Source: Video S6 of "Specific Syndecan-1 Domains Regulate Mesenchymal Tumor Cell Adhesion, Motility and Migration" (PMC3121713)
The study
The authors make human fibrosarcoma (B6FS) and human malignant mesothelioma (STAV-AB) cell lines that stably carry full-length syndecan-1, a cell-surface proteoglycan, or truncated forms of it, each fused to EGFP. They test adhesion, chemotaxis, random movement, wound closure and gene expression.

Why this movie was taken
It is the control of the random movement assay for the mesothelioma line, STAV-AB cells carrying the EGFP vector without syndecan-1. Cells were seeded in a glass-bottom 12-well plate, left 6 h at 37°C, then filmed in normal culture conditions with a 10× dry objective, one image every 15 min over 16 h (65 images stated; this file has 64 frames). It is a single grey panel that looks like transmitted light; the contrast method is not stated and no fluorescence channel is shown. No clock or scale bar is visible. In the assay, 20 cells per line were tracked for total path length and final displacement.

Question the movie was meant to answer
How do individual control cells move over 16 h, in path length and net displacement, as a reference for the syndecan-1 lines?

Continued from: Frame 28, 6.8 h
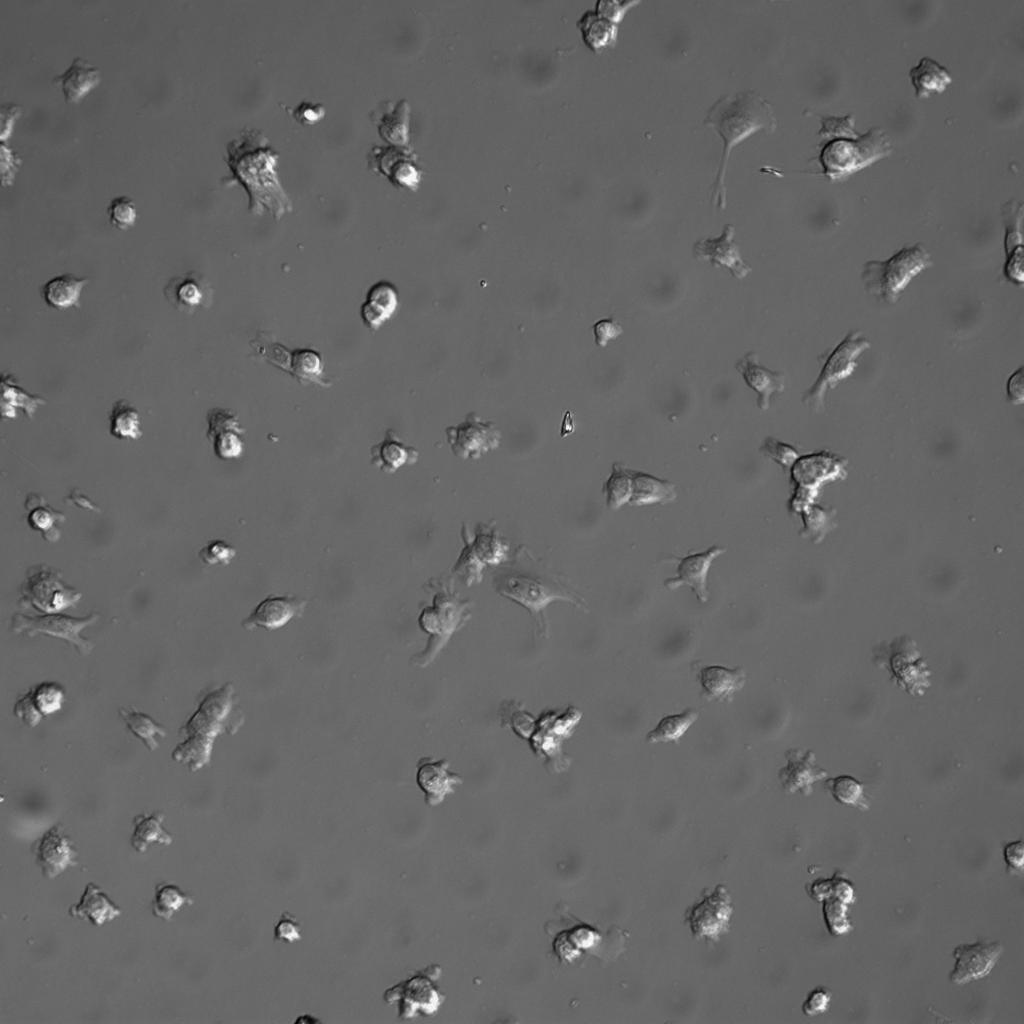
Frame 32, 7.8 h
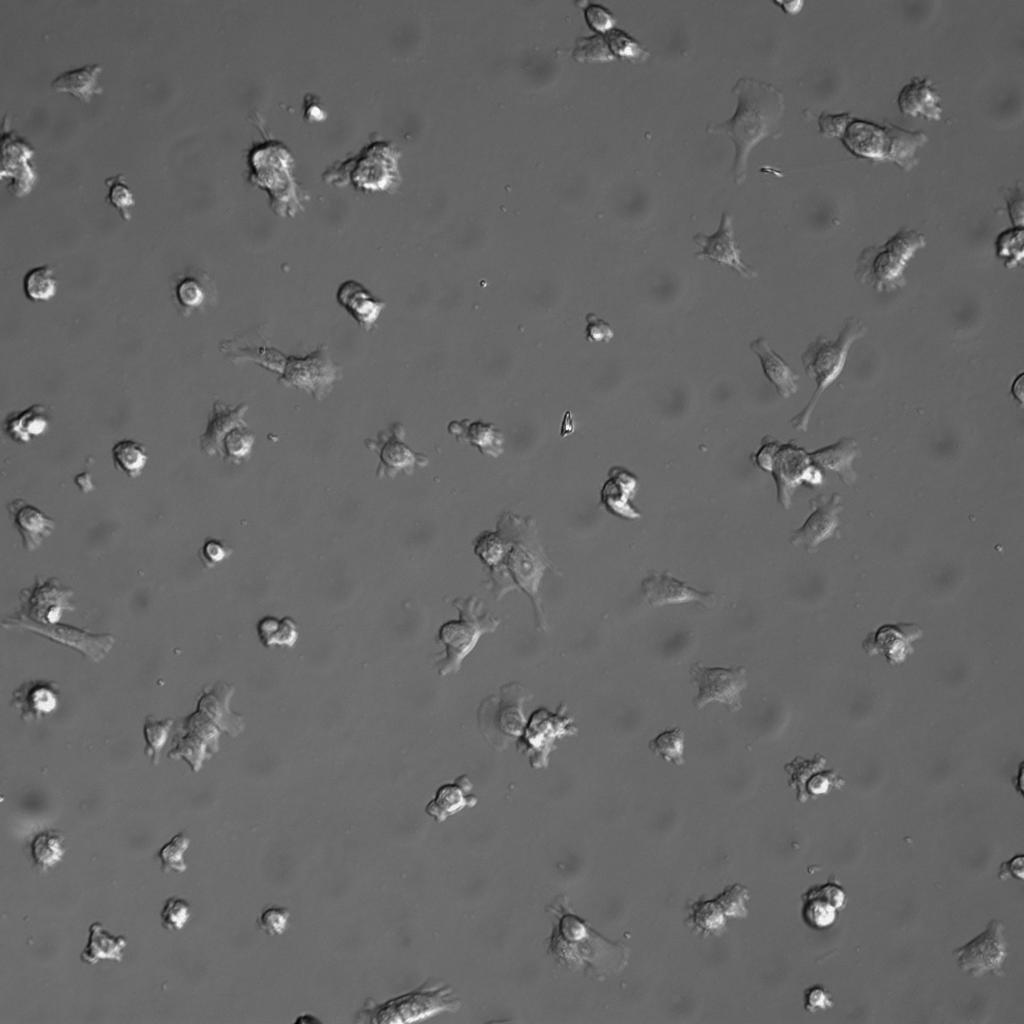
The population is adding cells: an isolated oval cell left of centre gives the clearest division so far. It draws in both points and becomes a smooth sphere by 7.0 h, stays round at 7.2 h, and is two adjoining bodies by 7.5 h. With no neighbour to hide behind, mitotic rounding and cytokinesis are much likelier than overlap, though no chromosomes are visible. The two bodies remain compact and touching.

Neighbours can also polarise away from each other. In the pair above, the rounded cell flattens into a ragged fan while its partner extends the opposite way, perhaps through contact inhibition of protrusion. The right-hand mass also loosens: one cell leaves and becomes a spindle, another fans outward, favouring clustered rounded cells over blebs.

The fan-shaped cell's tail thins and reaches the neighbour behind, then shortens and thickens by 7.8 h. Its foot has evidently released, yet its front advances only modestly. The isolated spindle again contracts and re-extends, with little displacement.

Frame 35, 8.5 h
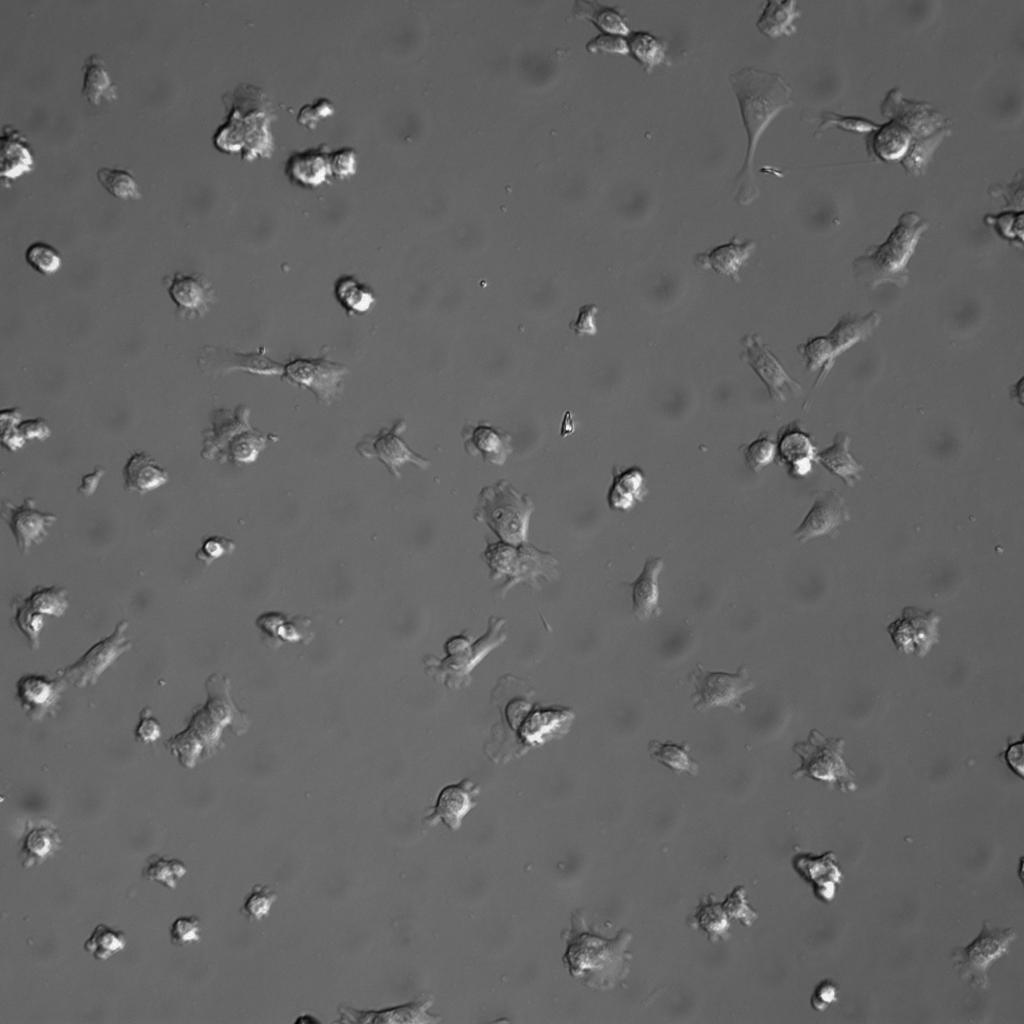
Rear release now reorients cells more often than it carries them far. The broad central cell holds its long tail to 8.0 h, loses it by 8.2 h and leaves a thin splinter on the glass, probably torn-off tail membrane. Its body advances the opposite way, past its rounded neighbour, which respreads behind it, so contact again does not block passage. The spindle right of centre contracts by 8.0 h and re-extends almost at right angles on the same spot. The fan-shaped cell's rear lengthens and plants a new foot, so the release I reported was short-lived.

At upper left, several small round cells flatten into ragged or oval cells, supporting delayed gain of footing. The right-hand mass opens into distinct bodies, strengthening the cluster reading.

In the upper-right group, a thin thread now shows between the debris and the cells, supporting a retraction fibre. The oval member becomes a smooth sphere, perhaps entering mitosis, while its neighbour spreads a broad lamella around it.

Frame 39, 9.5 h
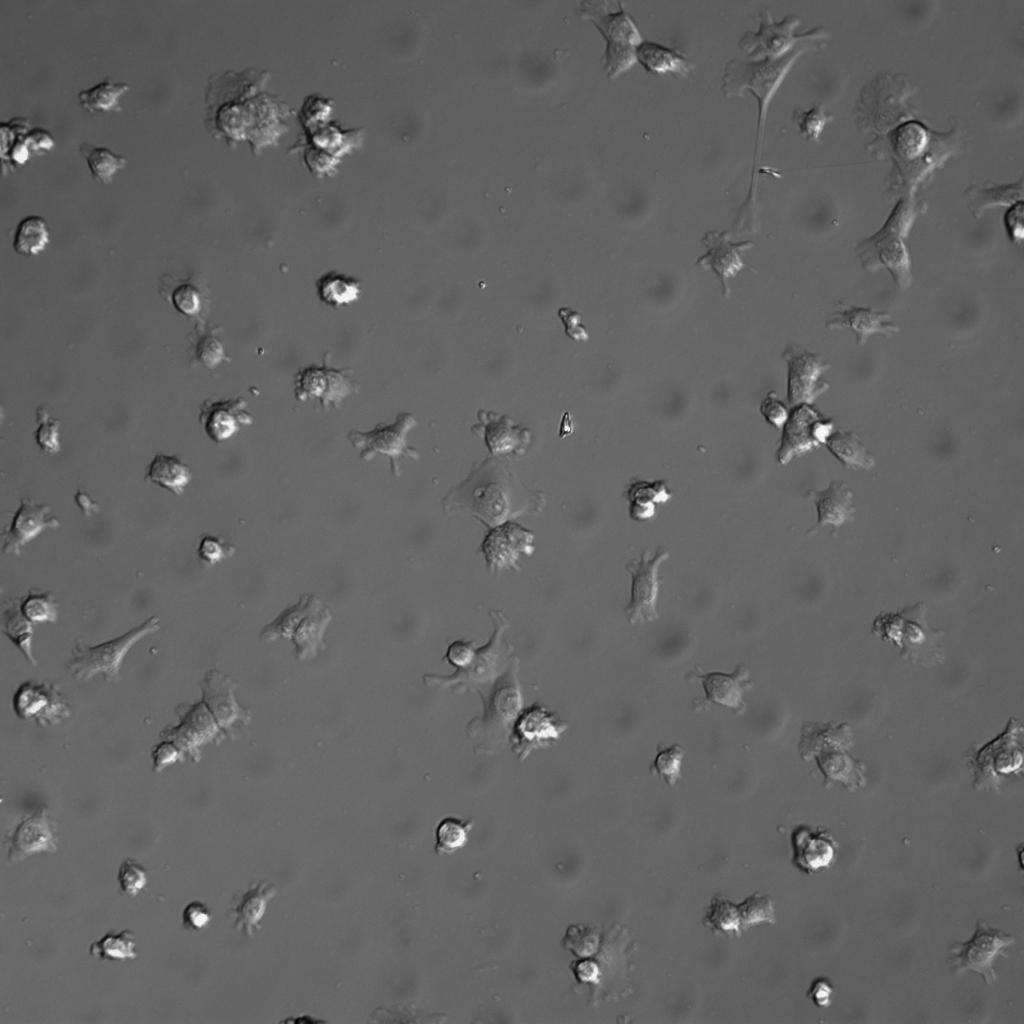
Cells pulling apart can gain distance in one step when a link breaks. In the polarised pair left of centre, the two partners stay joined by a taut thread until 9.2 h. By 9.5 h it is gone and the gap has widened by about a body length: the left partner recoils beside the cell above it as a compact, ragged body, while the other draws in the opposite way. Probably the link failed under actomyosin tension and stored strain helped retract both ends, again costing the left cell its elongated shape.

The upper-right fan-shaped cell has not let go: its tail thins into a long cord as its front meets a spreading neighbour. The sphere beside it stays round for an hour without cleaving, with broad lamella around it, weakening my mitosis suggestion.

Below mid-field, a bright ragged body and a thin elongated cell become distinct, favouring overlap there. The cell beneath them rounds up, perhaps for mitosis. The abandoned foot rounds, re-extends and shifts by about its own length, so "running down" was premature.

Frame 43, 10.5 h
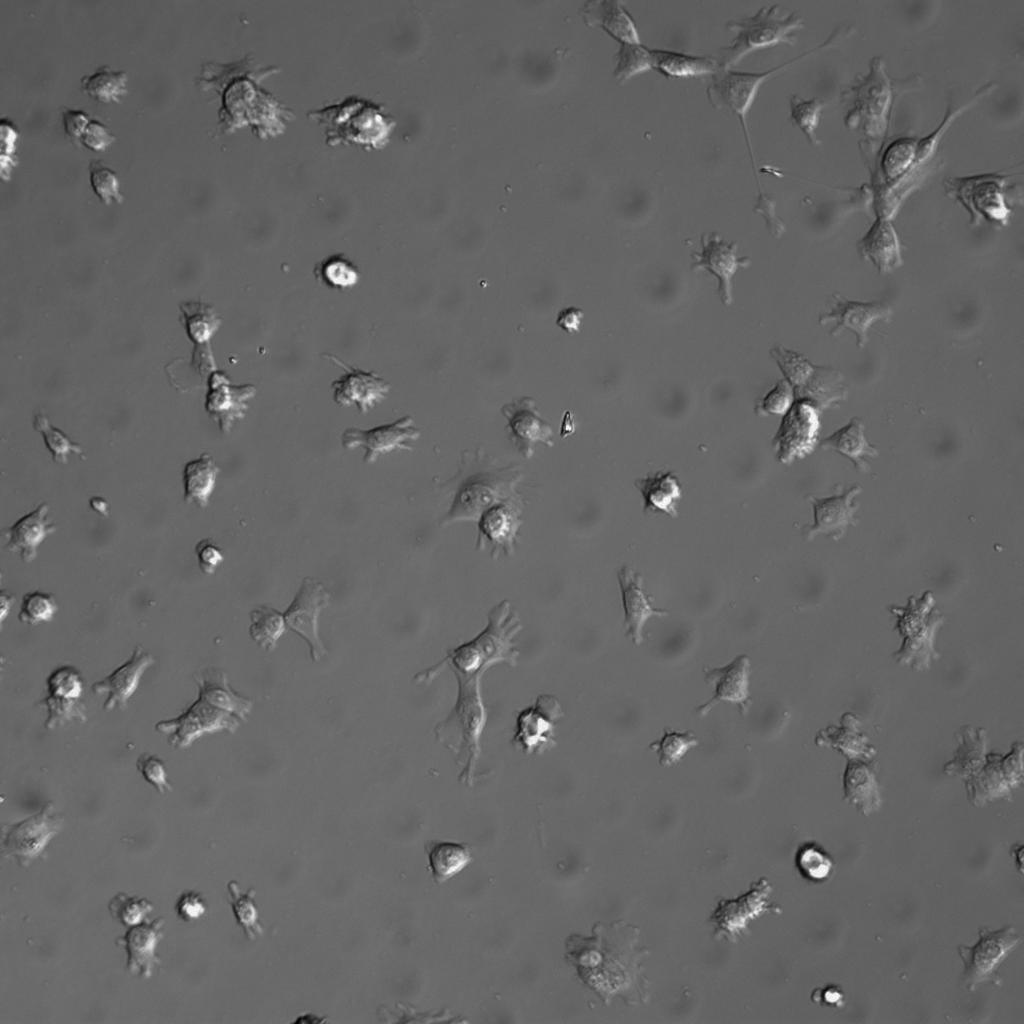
A dividing cell can travel without crawling, a caution for the path-length baseline. Near the left edge, a compact cell becomes a smooth sphere by 9.8 h, shifts about three cell diameters in half an hour toward two ragged neighbours, and is two equal smooth ovals by 10.2 h; these begin to roughen by 10.5 h. Both neighbours remain identifiable, so this is probably mitosis and cytokinesis. With no visible front, the sphere probably rolled or drifted on weakened adhesions.

Release can be followed by steady crawling: the right partner of the pair whose thread broke moves about a body length farther away in the hour, drawing a thin rear fibre behind it. The left partner instead stays flat beside the cell above, then stretches between that cell and a ragged one below. The upper-right fan-shaped cell narrows to a triangle while its foot stays near the debris, so its body gains no ground; its former rear neighbour moves away. A cell from the top pair stretches to meet this group end to end.

Below mid-field, the elongated cell pulls clear of the bright body, confirming overlap. The cell beneath, which I suggested was entering mitosis, instead respreads undivided.

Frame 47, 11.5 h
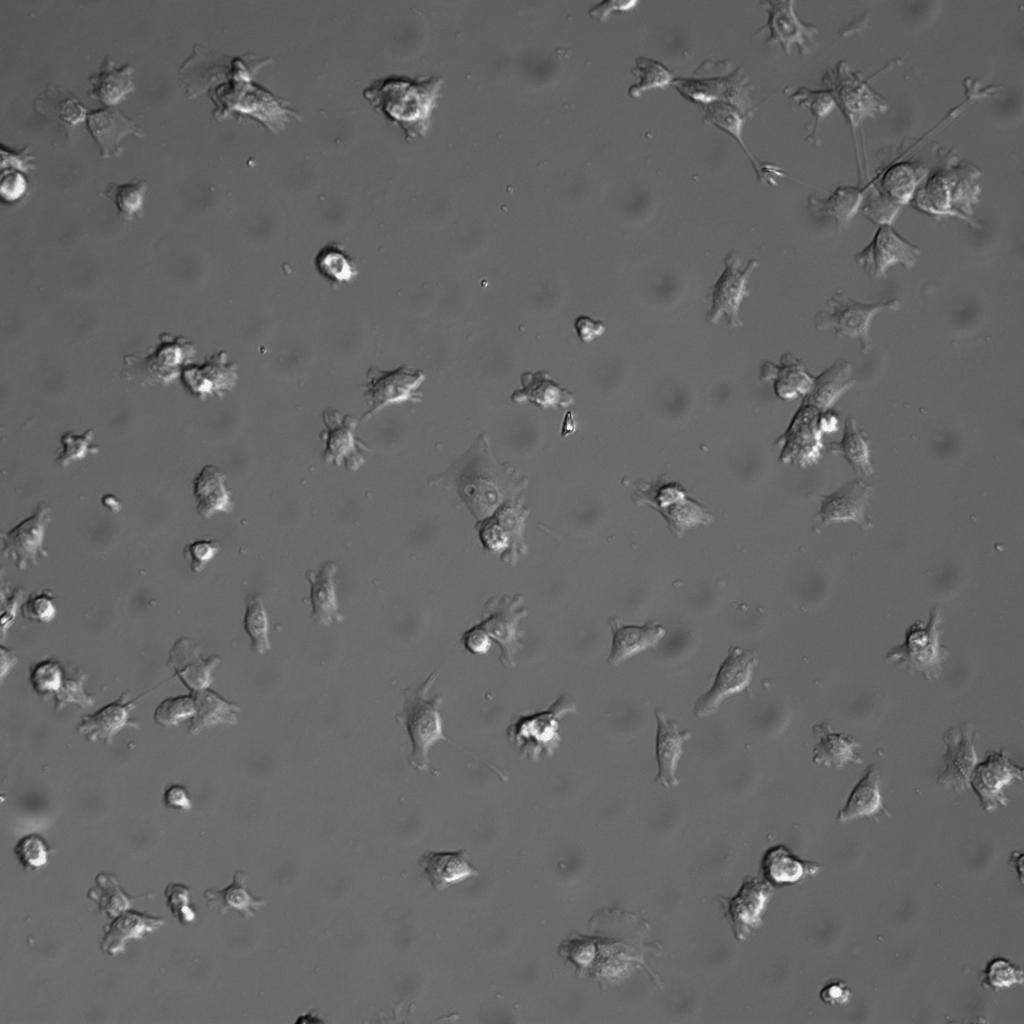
The division near the left edge now completes its cycle: both daughters re-establish footing. The two matched ovals enlarge by 10.8 h and flatten into thin, broad cells from 11.0 h, as expected when daughters rebuild adhesions after mitosis. This strengthens that reading over overlap.

Contracting neighbours can also gather over a flatter cell. Left of centre, the former left partner lies as a thin sheet between the cell above and the ragged one below; the two thicker bodies draw together and meet by 11.2 h, while its thin margin stays visible beside them. This is a group of three, not a pair joined by a bridge. Below them, two cells cross and touch again, one after rounding and respreading. Elsewhere a two-cell group separates into short spindles.

Protrusion still does not guarantee travel: at lower left, a cell stretches far toward a neighbouring group until 11.2 h, then contracts back the other way, leaving a thin thread. The upper-right fan-shaped cell draws its foot up to the debris, where its tail stays caught.

The upper-right sphere remains uncleaved after three hours, so simple mitosis is now unlikely. Two lower-margin cells round late, cause unknown.

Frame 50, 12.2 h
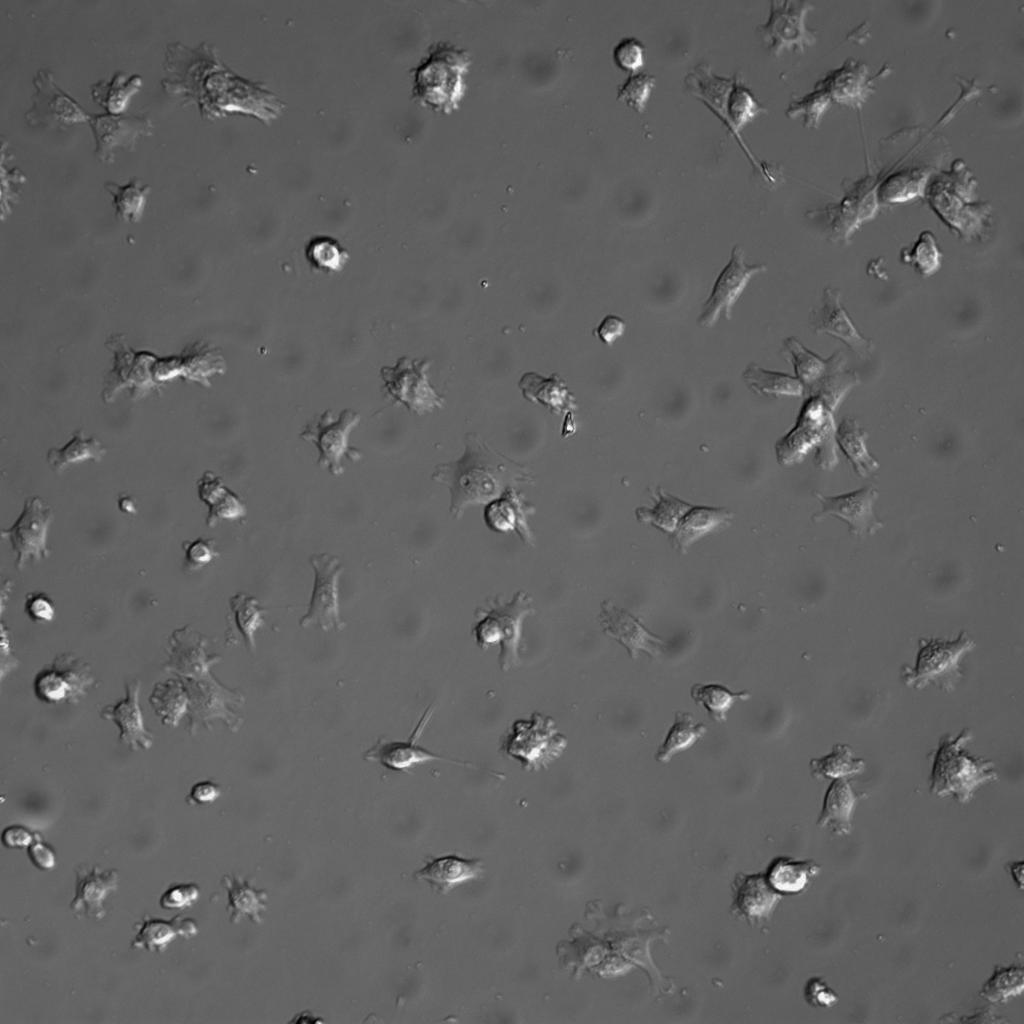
Approach between neighbours now ends in contraction as well as crowding. Right of centre, two spindles converge, the lower one stretching toward the other by 12.0 h; by 12.2 h both are compact, close but not clearly joined. This could be contact inhibition after a brief touch, or coincident rear retraction.

At lower left, an isolated compact cell turns smooth and round by 11.8 h and becomes two equal, adjoining ovals by 12.2 h, probably mitosis and cytokinesis.

Below mid-field, a spindle contracts and its axis swings, leaving two long, thin processes; the old tail tip hardly moves, so these are probably retraction fibres held by lasting adhesions.

In the upper-right group, the long-lived sphere flattens into a single oval beside broad lamella, further evidence against mitosis. The triangular cell below it rounds up and leaves a ragged fragment behind. The end-to-end contact near the top also breaks, and the stretched cell recoils into a compact body.

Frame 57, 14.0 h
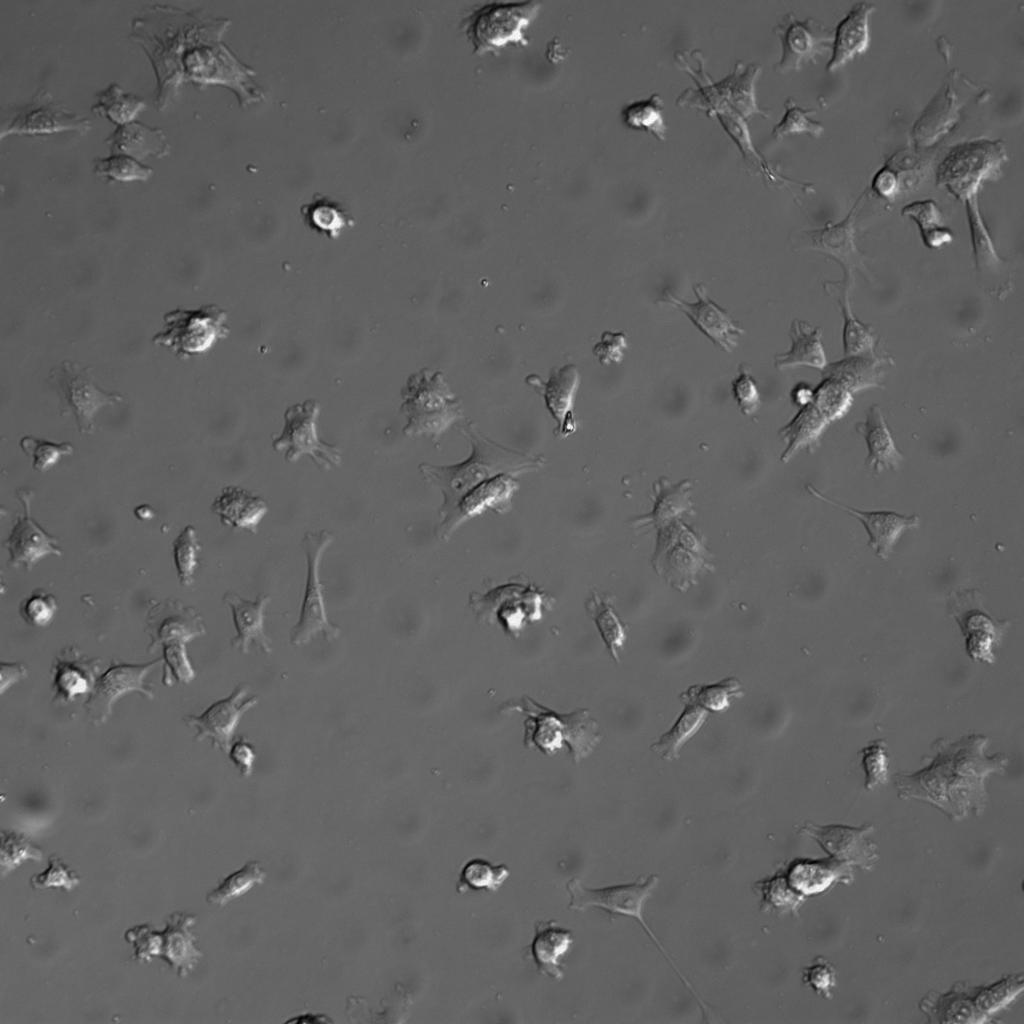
Cells now round and cleave in a burst, and one travels far while round, so part of the path comes without crawling. The spindle below mid-field, whose withdrawal I read as ordinary contraction, becomes a smooth sphere by 12.8 h, sheds its fibres and shifts about three diameters to the ragged cell above by 13.2 h. It has no front, but at 12.8 h it is drawn to a point on a thread leading to that cell, so a retraction fibre may have guided it. At 13.0 h a band crosses it, and by 13.2 h two similar bright bodies lie there, so this was probably mitosis; elsewhere, mitotic cells loosen from matrix (PMC10104879).

Right of centre, a sphere on a spread cell at 12.8 h becomes two bodies by 13.2 h, and more flat cells follow, another probable division. The round cell on the broad central cell is two adjoining bodies by 12.8 h, then respreads along that neighbour's flank. A compact cell in the upper-right group is spherical at 13.2-13.5 h, then two-lobed. The paired ovals at lower left press together again and roughen as they respread.

Left of centre, a partner crawls away while the rest contract. The bottom-centre pair parts, confirming two cells; one pulls a long thread from a held foot.

